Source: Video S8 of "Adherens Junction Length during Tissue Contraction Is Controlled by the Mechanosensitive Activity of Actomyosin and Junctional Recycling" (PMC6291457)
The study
The authors film the amnioserosa, the tissue that contracts during dorsal closure of the living Drosophila embryo, and ask how cells control the length of their adherens junctions while the tissue shrinks. They stretch the tissue, block endocytosis, or change E-cadherin levels. From earlier work, wild-type amnioserosa cells are known to show actomyosin-based pulses of apical contraction.

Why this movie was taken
It is the E-cadherin downregulation experiment. UAS-shg-RNAi (shg encodes E-cadherin) is expressed in the amnioserosa with the c332.3-Gal4 driver. No external stretch is described for this movie. Myosin II is tagged as Sqh-GFP (green) and E-cadherin with Tomato (magenta), which marks the cell junctions. Three panels show the same field: left, merge; middle, myosin; right, E-cadherin. Spinning-disk confocal. The printed clock runs from 0 to 2100 s over 71 frames, so about 30 s per frame. Scale bar 10 µm.

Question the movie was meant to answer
When E-cadherin is reduced, where in the cells is myosin found over time, and how do cell area and shape behave?

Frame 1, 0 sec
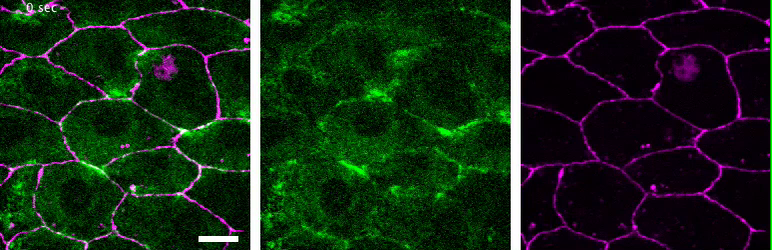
The amnioserosa is a sheet of large, flat cells covering the dorsal gap of the embryo, and its contraction helps draw the flanking epidermis together. E-cadherin joins neighbouring cells in an apical belt, linked through catenins to actin. Myosin II pulls on that actin either from a meshwork across the apex (medial pool) or along the belt itself (junctional pool). In wild-type cells, medial myosin is known to assemble and disperse with periods of about 1.5–6 min, making the apex shrink and relax (PMC4656187), so the junctions must repeatedly adjust their length. Lowering E-cadherin tests whether the amount of adhesion material affects where myosin works and how the cells deform.

Here the sheet is still intact: residual E-cadherin outlines every polygonal cell, without visible gaps. Complete cells are roughly 23–29 µm long and 12–20 µm wide. Most borders are smooth and straight or gently bowed, which suggests they are under tension with little slack, though shape alone does not measure force. Myosin is brightest in short stretches of some junctions and near vertices, while most apices hold only diffuse Sqh-GFP, excluded from round areas that are probably nuclei. A few broader patches lie beside junctions and could be medial foci. One frame cannot show whether these persist or pulse, and there is no control here for the degree of knockdown.

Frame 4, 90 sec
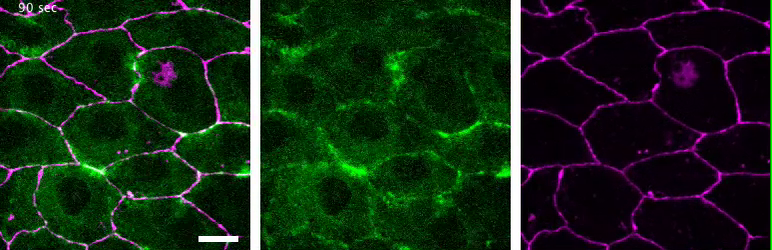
Myosin is being redistributed along cell edges, with no apex contracting visibly. Two junctional pools hold for all 90 s: the short border beneath the central cell and the border at that cell's right-hand vertex. From the first, Sqh-GFP spreads up the central cell's adjoining lower-left border, a faint beaded trail by 60 s and a more continuous line at 90 s. New motor assembly there or flow along cortical actin could both explain this.

Other pools turn over faster. The broad patch above the central cell thins to a weak line along the border within about a minute, so it was transient, as a medial focus would be. Myosin meanwhile gathers beside the curved border just above it.

E-cadherin outlines barely move, so these changes have not measurably altered cell area; forces may be balanced between neighbours. No apex fills with a strong medial focus, but 90 s is probably too short to rule out pulsing.

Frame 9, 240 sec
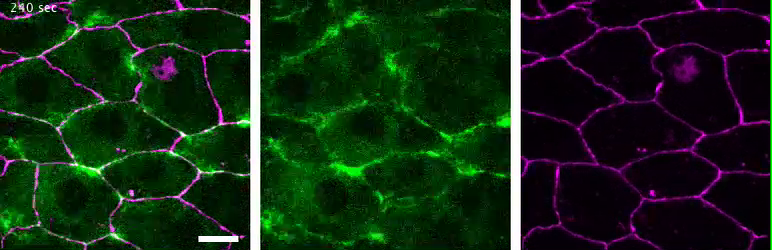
Junctional myosin is turning over border by border around contacts that keep nearly the same length. On the central cell's lower-left border, Sqh-GFP forms an almost continuous line at 120–150 s, then breaks up and is mostly gone by 240 s, leaving signal near the vertices at its ends. That is an episode of a few minutes, probably local motor assembly followed by disassembly, although flow toward the vertices could contribute. Meanwhile the adjacent short border keeps its strong pool throughout, and myosin strengthens along the central cell's upper-right and lower-right borders.

Medial activity is limited but present: from 210 s a patch appears away from E-cadherin in the cell to the left, and others form near the lower edge. None fills an apex or visibly shrinks it. The bowed left border of the lower-left cell straightens, suggesting a shift in the local balance of tension or pressure, but most outlines barely change. Myosin is therefore dynamic without clear area pulses so far.

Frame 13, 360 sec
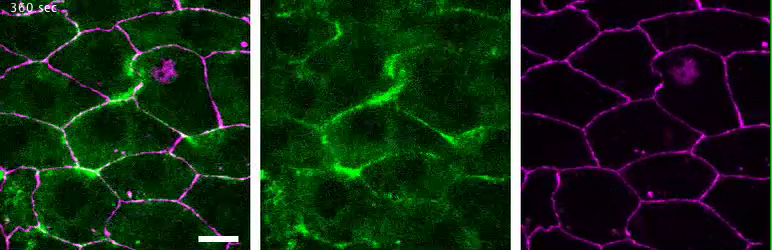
Myosin now sweeps around the top of the central cell while the cell above it shrinks. Sqh-GFP gathers at the left vertex by 270 s, extends along the upper-left contact by 300 s, and by 330–360 s is strongest on the short top border, mostly on the upper cell's side, where it joins the persistent pool beside the curved border. The front covers at least 10 µm in about 90 s. Cortical flow or a travelling wave of assembly and disassembly could explain this, and 30 s sampling cannot separate them. The upper-left contact stays close to 14 µm, but the top border shortens from about 8 to 6 µm and the upper cell's area falls by about 8%. That fits a pull by its cortical myosin, although neighbours could contribute. The short border beneath the central cell keeps its strong pool.

The left-edge cell may be deforming too. Its medial patch strengthens to about 300 s, then breaks into weaker scatter, while its E-cadherin borders become wavier, including the one that had straightened earlier. That would fit a local apical pulse leaving slack junctions, but the cell is cut off, so its area cannot be judged.

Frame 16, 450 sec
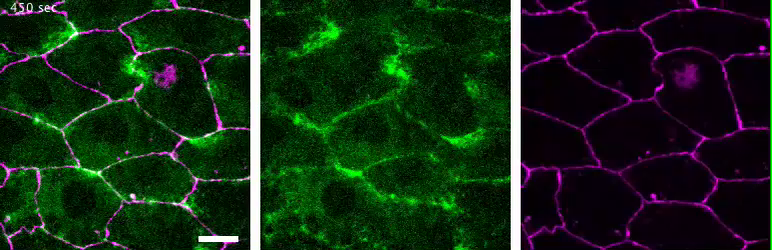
The myosin sweep on the central cell's upper-left border is ending: Sqh-GFP thins to a faint line by 450 s, while signal stays concentrated at the curved border just beyond its upper end. Flow into that pool would fit, but so would disassembly along the contact beside a separately maintained pool.

Myosin is meanwhile building elsewhere. At the upper-left cell's right-hand vertex it brightens through 420 s, then by 450 s spreads into a broad, fibrous band along that cell's lower border. Because the band lies mostly on the upper-left cell's side of E-cadherin, it is probably cortical actomyosin next to the junction, not a belt shared equally by both cells. Sqh-GFP also strengthens from 390 s along the lower border of the small cell beneath the central cell, and from 420 s on the border leading left from the central cell's left vertex.

The short-border and right-vertex pools persist. The cell above the central cell stops shrinking and regains only about 3% in area, so its contraction during the sweep is only slowly reversed. Other complete cells keep nearly the same area.

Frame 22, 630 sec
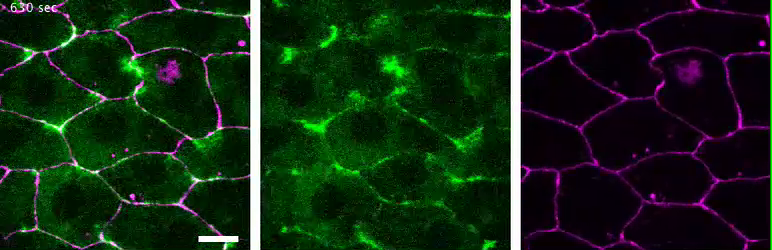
Myosin is condensing from cortical bands into vertices and junctions. At the central cell's left vertex, Sqh-GFP broadens along the left-leading border by 510 s, packs by 570 s into a wedge mostly filling the corner of the neighbour across the upper-left border, then thins along the two borders meeting there by 630 s. The upper-left cell's fibrous band breaks up over the same minutes, leaving an arc on E-cadherin near its right-hand end and a compact patch at the other. Cortical flow toward junctions would explain both, as would loss of the middle with retention at the ends. That contact shortens from about 10 to 8.5 µm meanwhile, as junctional contraction would produce.

The short-border pool beneath the central cell finally weakens from about 570 s, so it was long-lived but not fixed, while the right-vertex pool persists.

At the lower left, wavy E-cadherin borders straighten by about 540 s as nearby medial scatter fades. This supports the earlier idea of a local pulse followed by relaxation, although pulling by neighbours could also take up slack. The central cell widens by about 7%, perhaps yielding passively to its neighbours, since its own borders hold less myosin.

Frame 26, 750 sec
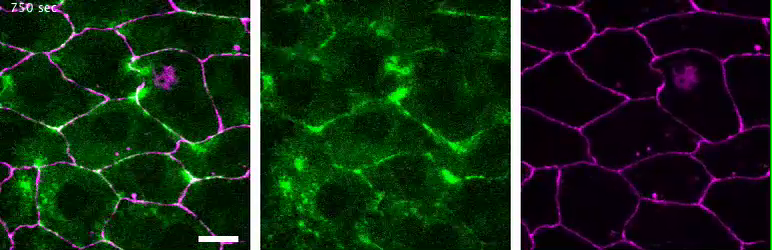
Myosin activity is shifting toward the lower left, where medial foci assemble as several older cortical pools disperse. In the left neighbour, beside its border with the lower-left cell, Sqh-GFP appears as a broad patch by 690 s, is strongest around 720 s and becomes a smaller focus against the border by 750 s. Contraction of the meshwork toward the junction would explain this, as would partial disassembly. A second medial cluster grows in the left-edge cell, and fine scatter appears inside the lower-left cell.

Nearby E-cadherin borders become slightly wavier by 750 s. The lower-left cell, which is fully in view, begins to shrink as its scatter appears, losing about 4% of its area between 690 and 750 s. That fits a medial pulse in its own apex, although pulling by the neighbouring foci could contribute; the other two cells are cut off.

The central cell's left-vertex wedge keeps shrinking and its short-border pool fades, while the right-vertex pool persists and myosin concentrates at the cell's upper vertex. The upper-left cell's arc has dispersed, and the central cell gives back most of its recent expansion.

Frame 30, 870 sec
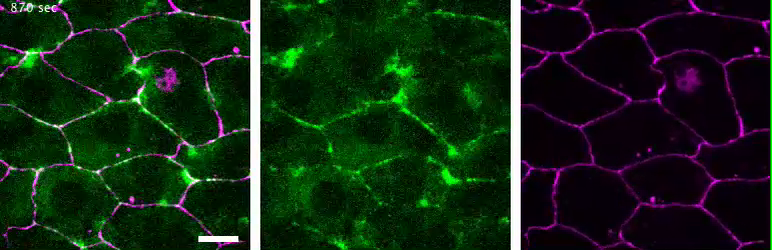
The lower-left medial episode is ending and has left the lower-left cell smaller. Sqh-GFP breaks into clusters by 780 s and is mostly diffuse by 840 s, so these foci lasted only two to three minutes, much shorter than the right-vertex pool. The lower-left cell reaches about 92% of its 690 s area by 810 s, mainly because its lower border moves inward, then recovers only slightly. That resembles a pulse that is partly retained, although the cell below could also be pulling or expanding.

A new patch appears at the upper-left cell's left-hand vertex by 840 s and intensifies by 870 s, spanning the vertex into the cell beneath, just after a patch farther left in that lower cell fades. Flow toward the vertex is possible, but no connecting track is visible, so separate assembly is equally plausible.

Around the central cell, myosin spreads from the left-vertex wedge into a thinner line along the upper-left border, becomes more continuous along the upper-right border, and returns near the lower end of the lower-left border. These contacts can therefore be recruited repeatedly, without visible shortening or clear change in the central cell's area.

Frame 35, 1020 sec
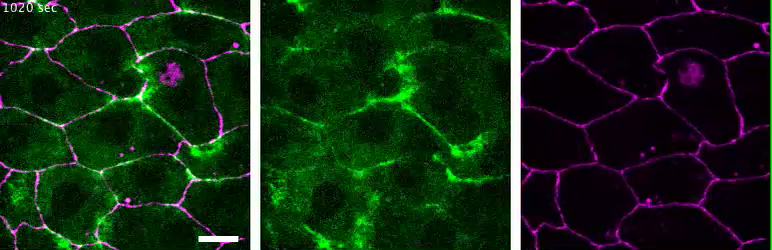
Myosin is consolidating into a continuous actomyosin cable on the central cell's upper-right border. Sqh-GFP there becomes more even from 930 s and is most uniform around 960 s; at its lower end the right-vertex pool broadens into a crescent along the next border. The crescent lies mostly across that border, inside the cell below the upper-right neighbour, rather than on E-cadherin, so it is probably cortical meshwork anchored beside the junction. The cable's contact stays straight and close to 16 µm, as if its pull were resisted.

On the upper-left border, myosin thins near the left vertex while building toward the upper vertex and curved border. This repeats the direction of the earlier sweep, which slightly favours flow, though local turnover remains possible.

The upper-left cell's vertex patch largely disperses by 960 s. A new cluster between the lower-left and lower cells grows from 930 s, is most compact around 990 s and spreads into scatter by 1020 s. Another medial patch forms in the left-edge cell by about 960–1020 s. The lower-left cell loses a further 5% of its area, gradually; the other complete cells show no clear pulse.

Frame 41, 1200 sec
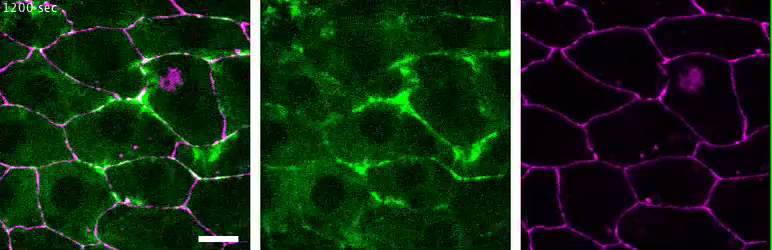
Medial and cortical foci are giving way to myosin lines on junctions. Beside the central cell's lower-left border, Sqh-GFP gathers as a diffuse patch by 1080 s, narrows to a beaded line on the contact by 1140 s, then fades as the short border beneath brightens into a wedge at its right-hand vertex by 1200 s. Cortical flow could link these steps, but so could successive assembly. The short-border pool, which faded earlier, has therefore re-formed.

In the lower left, medial myosin compacts beside a vertex at 1050–1080 s and disperses by 1140 s, while the left-edge cell's wavy E-cadherin borders straighten. This slack-then-taut episode supports a local pulse and relaxation, although that cell is cropped.

Myosin also extends along the upper border of the upper-right neighbour from 1050 s, and that bowed contact flattens, consistent with rising line tension or lower pressure inside. The crescent beneath that neighbour spreads into a fibrous cortical band in the cell below. The cell above the central cell enlarges by about 7%, so complete apices do change size slowly. The cable stays bright near the upper vertex, but its lower end dims by 1200 s, with central cell area nearly unchanged.

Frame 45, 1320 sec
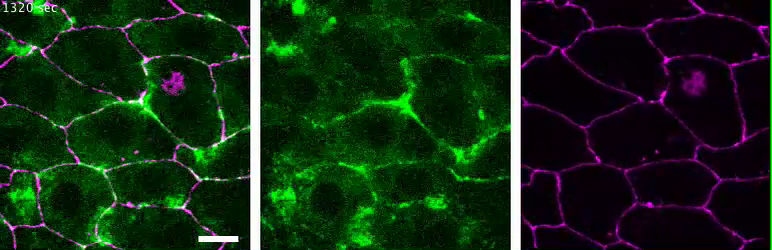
A medial pulse in the left-edge cell coincides with local deformation of its junctions. Sqh-GFP is diffuse there until 1260 s, appears as a mesh of clusters at 1290 s and condenses by 1320 s, while the upper part of that cell's far E-cadherin border is drawn inward and kinks. Contraction of the apical meshwork, buckling junctions that have not shortened, would explain this, though a pull from outside the field could contribute. A second medial patch, beside the lower-left cell's lower right border, grows from 1230 s without clear shrinkage.

The short-border wedge thins as myosin extends down the contact between the lower-left and lower cells, joining the line below. Beaded myosin also spreads along the central cell's upper-left border toward its left vertex, opposite to the earlier sweeps, which weakens the case for one steady flow direction.

The upper-right cable survives only in its upper half, with the lower half close to background by 1320 s, while the cortical band beyond it compacts. The kinked border above the central cell is now almost straight as the cell above enlarges by another 5%. Stretch by that cell could have taken up the slack, as could local contraction. Central cell area is nearly unchanged.

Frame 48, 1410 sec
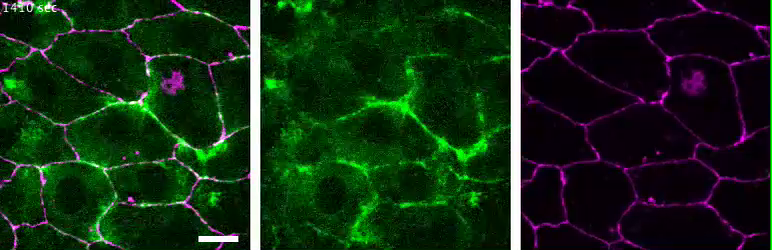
The left-edge cell is relaxing after its medial pulse. Its condensed Sqh-GFP fragments by 1350 s, leaves a brief focus at its upper-right corner, and is mostly diffuse by 1410 s. Its border with the lower-left cell moves outward by about 1 µm, while the kinked part of its far border stays in view. That fits re-expansion of the apex after the meshwork disperses, although drift or a neighbour's pull could contribute in this cropped cell.

The small complete cell beneath the central cell now contracts with its own medial myosin. Its patch compacts at the lower-right vertex by 1350 s and disperses by 1410 s, leaving a line on the lower contact, while its area falls by about 6% from 1320 s, mainly as its upper and left borders move inward. Across the adjoining junction, the right neighbour gathers scatter at 1380 s that condenses by 1410 s. Mechanical coupling could prompt this sequence, but coincidence is possible, and that neighbour is cut off.

Around the central cell, myosin retreats from the left vertex, the lower half of the upper-right cable begins to refill, and the cortical band beyond it intensifies. The central cell shrinks by only about 3%.

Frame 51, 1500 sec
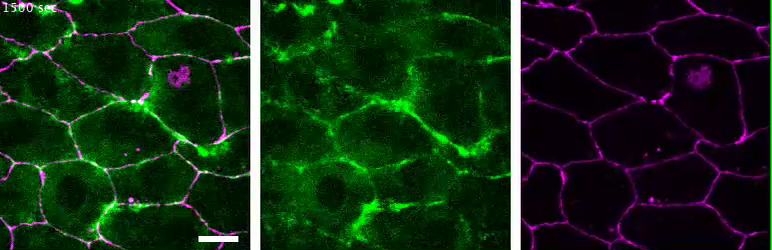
Myosin is leaving the remaining medial foci and strengthening along junctions, and the small cell's apex re-expands as its medial myosin disappears. The focus near the left edge and the patch in the right neighbour of the small cell both disperse by about 1440 s. The small cell regains about 6% in area by 1500 s, completing a shallow, reversible pulse. The central cell dips to its smallest size so far at 1470 s, about 4% below 1410 s, then starts to recover.

On the contact between the lower-left and lower cells, Sqh-GFP thickens toward its upper vertex from 1440 s and joins the line beneath the small cell. Myosin also returns to the central cell's left vertex by 1470–1500 s, reaching along both adjoining borders. This is a further recruitment there, and new assembly or flow could produce it. At the upper left, scattered signal develops into an arc near the junctions.

The upper-right cable is again continuous, with a bright lower end, and its cortical band persists. Its contact has shortened slightly, to about 14 µm. E-cadherin vertices on the left side shift inward by roughly 1 µm, which tissue drift could explain. Borders of complete cells stay smooth.

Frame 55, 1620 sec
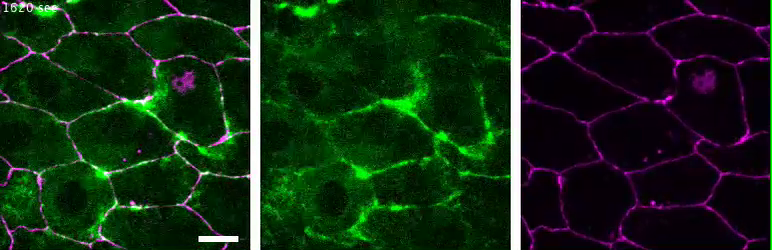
Myosin is condensing from lines into vertices around the central cell, while a new medial assembly starts in the left-edge cell. On the short border beneath the central cell, Sqh-GFP shifts toward the right-hand vertex by 1560 s and packs into a compact focus by 1620 s, as signal also strengthens along the adjoining contact with the small cell. Flow along the cortex fits this stepwise shift, but local assembly at the vertex could add to it.

The upper-right cable thins slightly, keeping a distinct focus at its lower end, and its contact continues to shorten, from about 14.2 to 13.6 µm. Sustained pull by the cable could drive this, although the neighbours are moving too. Myosin strengthens on the upper-right neighbour's far border by 1590 s, while the upper-vertex pool broadens inside that neighbour. Myosin fades at the central cell's left vertex and on the lower-left/lower cell contact.

In the left-edge cell, clustered mesh reappears at 1620 s, about 330 s after the previous one, supporting repeated medial pulses; contraction is not yet evident. The central cell re-expands by about 5%, completing the recovery from its dip.

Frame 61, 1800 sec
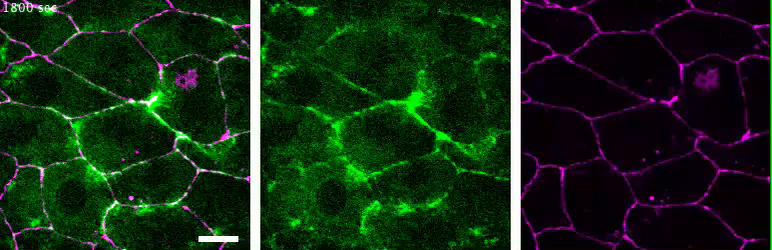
The cable on the central cell's upper-right border is now accompanied by clear junction shortening. Thinned at 1620 s, it becomes continuous again by 1740 s, while its contact shortens from about 13.6 to 11.6 µm by 1800 s and stays straight. The upper-right neighbour loses about 5% of its area and the central cell about 4%. Junctional contraction without buckling would explain this, though medial myosin spreading inside that neighbour from the upper vertex could help pull.

The left-edge cell goes through another medial pulse. The mesh seen at 1620 s condenses into one strong focus at that apex's upper side by 1650 s, fragments by 1710 s and is mostly gone by 1740 s. Its far E-cadherin border comes into view, wavy, and remains there at 1800 s. This supports repeated apical contraction with delayed re-expansion, although tissue drift or a neighbour's pull could contribute.

Sqh-GFP brightens at the central cell's left vertex from 1680 s, then extends down the lower-left border by 1800 s, nearly meeting the short-border wedge, which loosens into a broader patch. Assembly or flow could bridge this gap.

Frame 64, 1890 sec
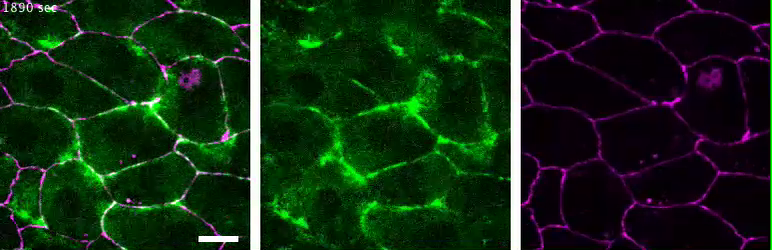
The left-edge cell, now almost entirely in view, contracts as it rebuilds medial myosin. Sqh-GFP gathers from 1830 s and stretches into a band beside the lower contact by 1890 s, while the far E-cadherin border moves inward and stays wavy. The apex narrows from about 9.5 to 7.5 µm and loses about 16% of its area, with its opposite border almost still. That favours contraction of this cell's own meshwork over drift.

Myosin is shifting down the central cell's left side. Sqh-GFP thins at the left vertex after 1800 s, gathers lower on the lower-left border by 1860 s, and by 1890 s forms a branched patch reaching into the left neighbour and nearly joining the short-border pool. That pool is most compact at 1860 s, then spreads along its contact. Downward cortical flow fits this order, but local assembly and disassembly could reproduce it.

At the top left, faint scatter at 1860 s becomes two compact foci by 1890 s, one in the upper-left cell beside its lower border, the other in the cell above the central cell, near its upper-right border. Assembly takes about 30 s. The upper-right cable starts to dim at its lower end, with its contact steady at about 12 µm.

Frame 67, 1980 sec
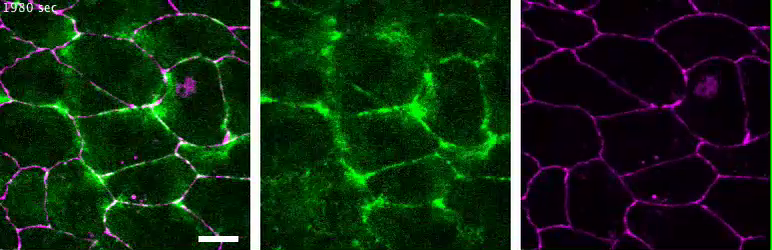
The left-edge cell is re-expanding as its latest medial pulse ends. Its myosin band thins by 1920 s and is diffuse by 1950 s, while its far E-cadherin border moves outward and loses waviness and its opposite border moves the other way, into the lower-left cell. The apex widens from about 7.5 to 10 µm and its area rises by about 16% by 1980 s. Borders moving apart cannot be drift, so this supports relaxation of the cell's own meshwork, helped perhaps by pull from outside. The lower-left cell loses about 8% of its area over the same 90 s, partly by yielding to this neighbour.

At the top left, the compact focus opens into a mesh at 1920 s, condenses beside the next vertex at 1950 s and breaks up by 1980 s. The contact alongside shortens by about 2 µm, probably because the medial pull drew its vertices together. The second focus disperses without clear shrinkage of its cell.

The branched patch on the central cell's lower-left border fades while myosin rebuilds at the left vertex, so the downward shift did not continue. The upper-right cable has lost its lowest quarter by 1920 s, though the rest persists, and the central cell shrinks by about 3%.

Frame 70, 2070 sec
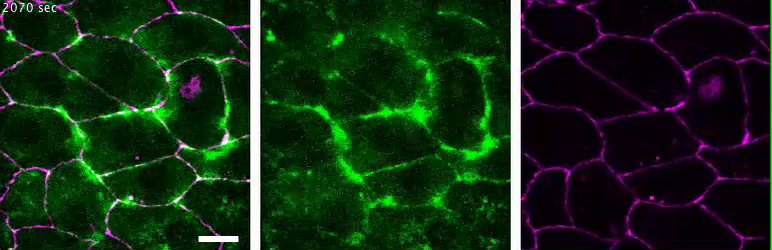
Myosin is consolidating along the central cell's left side while its upper-right cable breaks down and the cell itself shrinks. On the lower-left border, diffuse Sqh-GFP thickens by 2040 s and by 2070 s forms an almost continuous band from the left vertex to the short-border pool. New assembly probably contributes, since the patch brightens in place while the left-vertex pool remains. The cable's loss spreads upward from its lower end until only the part near the upper vertex is left by 2070 s; retraction or local disassembly could explain this. Myosin also thickens on the upper-right neighbour's far border and at its lower corner. The central cell loses about 6% of its area in 90 s, which contraction of its bordering myosin could cause, though neighbours may also push in.

The left-edge cell has finished relaxing: its apex stays about 10 µm wide, while fine medial scatter returns there and in the lower cell by 2070 s.

Over the movie, E-cadherin-depleted cells hold most of their bright myosin at junctions and vertices, with brief medial pulses that contract few apices strongly. Slow change is substantial, however: the central cell is about 14% smaller than at the start and the lower-left cell about 24%. Without a control, this movie cannot assign that balance to the knockdown.

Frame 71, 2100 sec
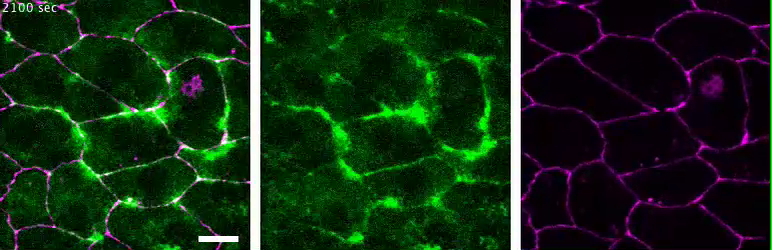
Myosin is condensing from loose cortical or medial scatter into compact foci as two complete cells continue to shrink. At the lower-right corner of the lower-left cell, diffuse Sqh-GFP packs within 30 s into one bright focus beside the vertex, and that cell's area falls by about 3%. On the small cell's lower contact, a thin band gathers into a compact spot away from the corner. Contraction or flow of the actomyosin mesh would produce both, as could local assembly with loss around it.

The band down the central cell's left side holds its two thick segments, and myosin becomes more continuous on the border leading left from the left vertex. That recruitment is therefore persisting. The upper-right cable has not recovered, while the pool at the upper vertex stays strong. At the upper left, the focus beside the vertex disperses.

Scatter persists in the left-edge cell, but one interval cannot show whether another pulse follows. The movie ends with myosin still dynamic and most outlines smooth, but not with constant cell areas: the central cell is about 15% and the lower-left cell about 26% smaller than at the start.

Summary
Amnioserosa cells deform when myosin II contracts the apical meshwork or pulls along E-cadherin belts. In these E-cadherin-RNAi cells the sheet stayed continuous, and Sqh-GFP repeatedly assembled and dispersed, mostly at junctions, vertices and the cortex beside them. Myosin swept around the top of the central cell at 270–390 s as the cell above shrank by about 10%. A cable on the central cell's upper-right border became continuous around 930–960 s, lost its lower half by 1320 s, refilled by 1440 s and receded upward from about 1890 s. Its contact shortened from about 16 to 12 µm, mainly between 1200 and 1800 s.

Medial foci typically lasted one to three minutes. The left-edge cell pulsed repeatedly, with myosin peaks near 300, 700, 990, 1320, 1660 and 1860 s. Once nearly all in view, it shrank by about 16% at 1800–1890 s and re-expanded by 1980 s. The small cell contracted by about 6% at 1320–1410 s and recovered.

Areas were not constant. By 2100 s the lower-left cell was about 26% smaller, the central cell 15% and the upper-right neighbour 12%, while the cell above the central cell was about 12% larger.

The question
Largely answered for location, partly for cause. Myosin is mainly at junctions and vertices throughout: about three quarters of the brightest 2% of Sqh-GFP signal lies within 0.5 µm of E-cadherin outlines that, with this margin, cover about a fifth of the field. Complete cells keep mostly smooth outlines and fluctuate slowly, by about 5–17% over 700 s, on top of the decline. Pulses and wavy junctions are not abolished.

This movie has no control, but the same study's unstretched wild-type sequence differs: medial foci dominate, only about 40% of the brightest signal is at junctions, and complete cells swing by roughly 30–55% in 680 s. After stretch, that tissue resembles this one, with about three quarters at junctions. In the E-cadherin-overexpression movie, junctions are wavy and myosin shows little junctional preference. The contrast supports weaker pulsing and more junctional myosin when E-cadherin is reduced. It rests on one field each, differing in cell size and sampling, without a measure of knockdown, so it cannot settle the cause.

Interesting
1. The kinked border above the central cell draws its ends together from about 13 to 10 µm by 1050 s beside persistent myosin, then straightens mainly between 1200 and 1320 s, as the cell above enlarges by about 12% from 1020 s. Contraction followed by stretch would fit, but the cause is not shown. Laser cuts before and after, with contour-length measurements, would test this.

2. Myosin runs along contacts in both directions and often returns to the same vertices. Vertices may nucleate or trap actomyosin. I am confident of the recurrence but unsure of the mechanism. Imaging every few seconds with a Rho1-activity sensor, plus photobleaching, could separate flow from local assembly.

3. One cell, the central cell's upper-right neighbour, carries a granular mass about 6–7 µm across in the E-cadherin-Tomato channel throughout, moving with the cell. It could be internalised E-cadherin, an engulfed body or autofluorescence, and I have low confidence in any of these. Z-stacks, untagged controls and endosome or lysosome markers would distinguish them.

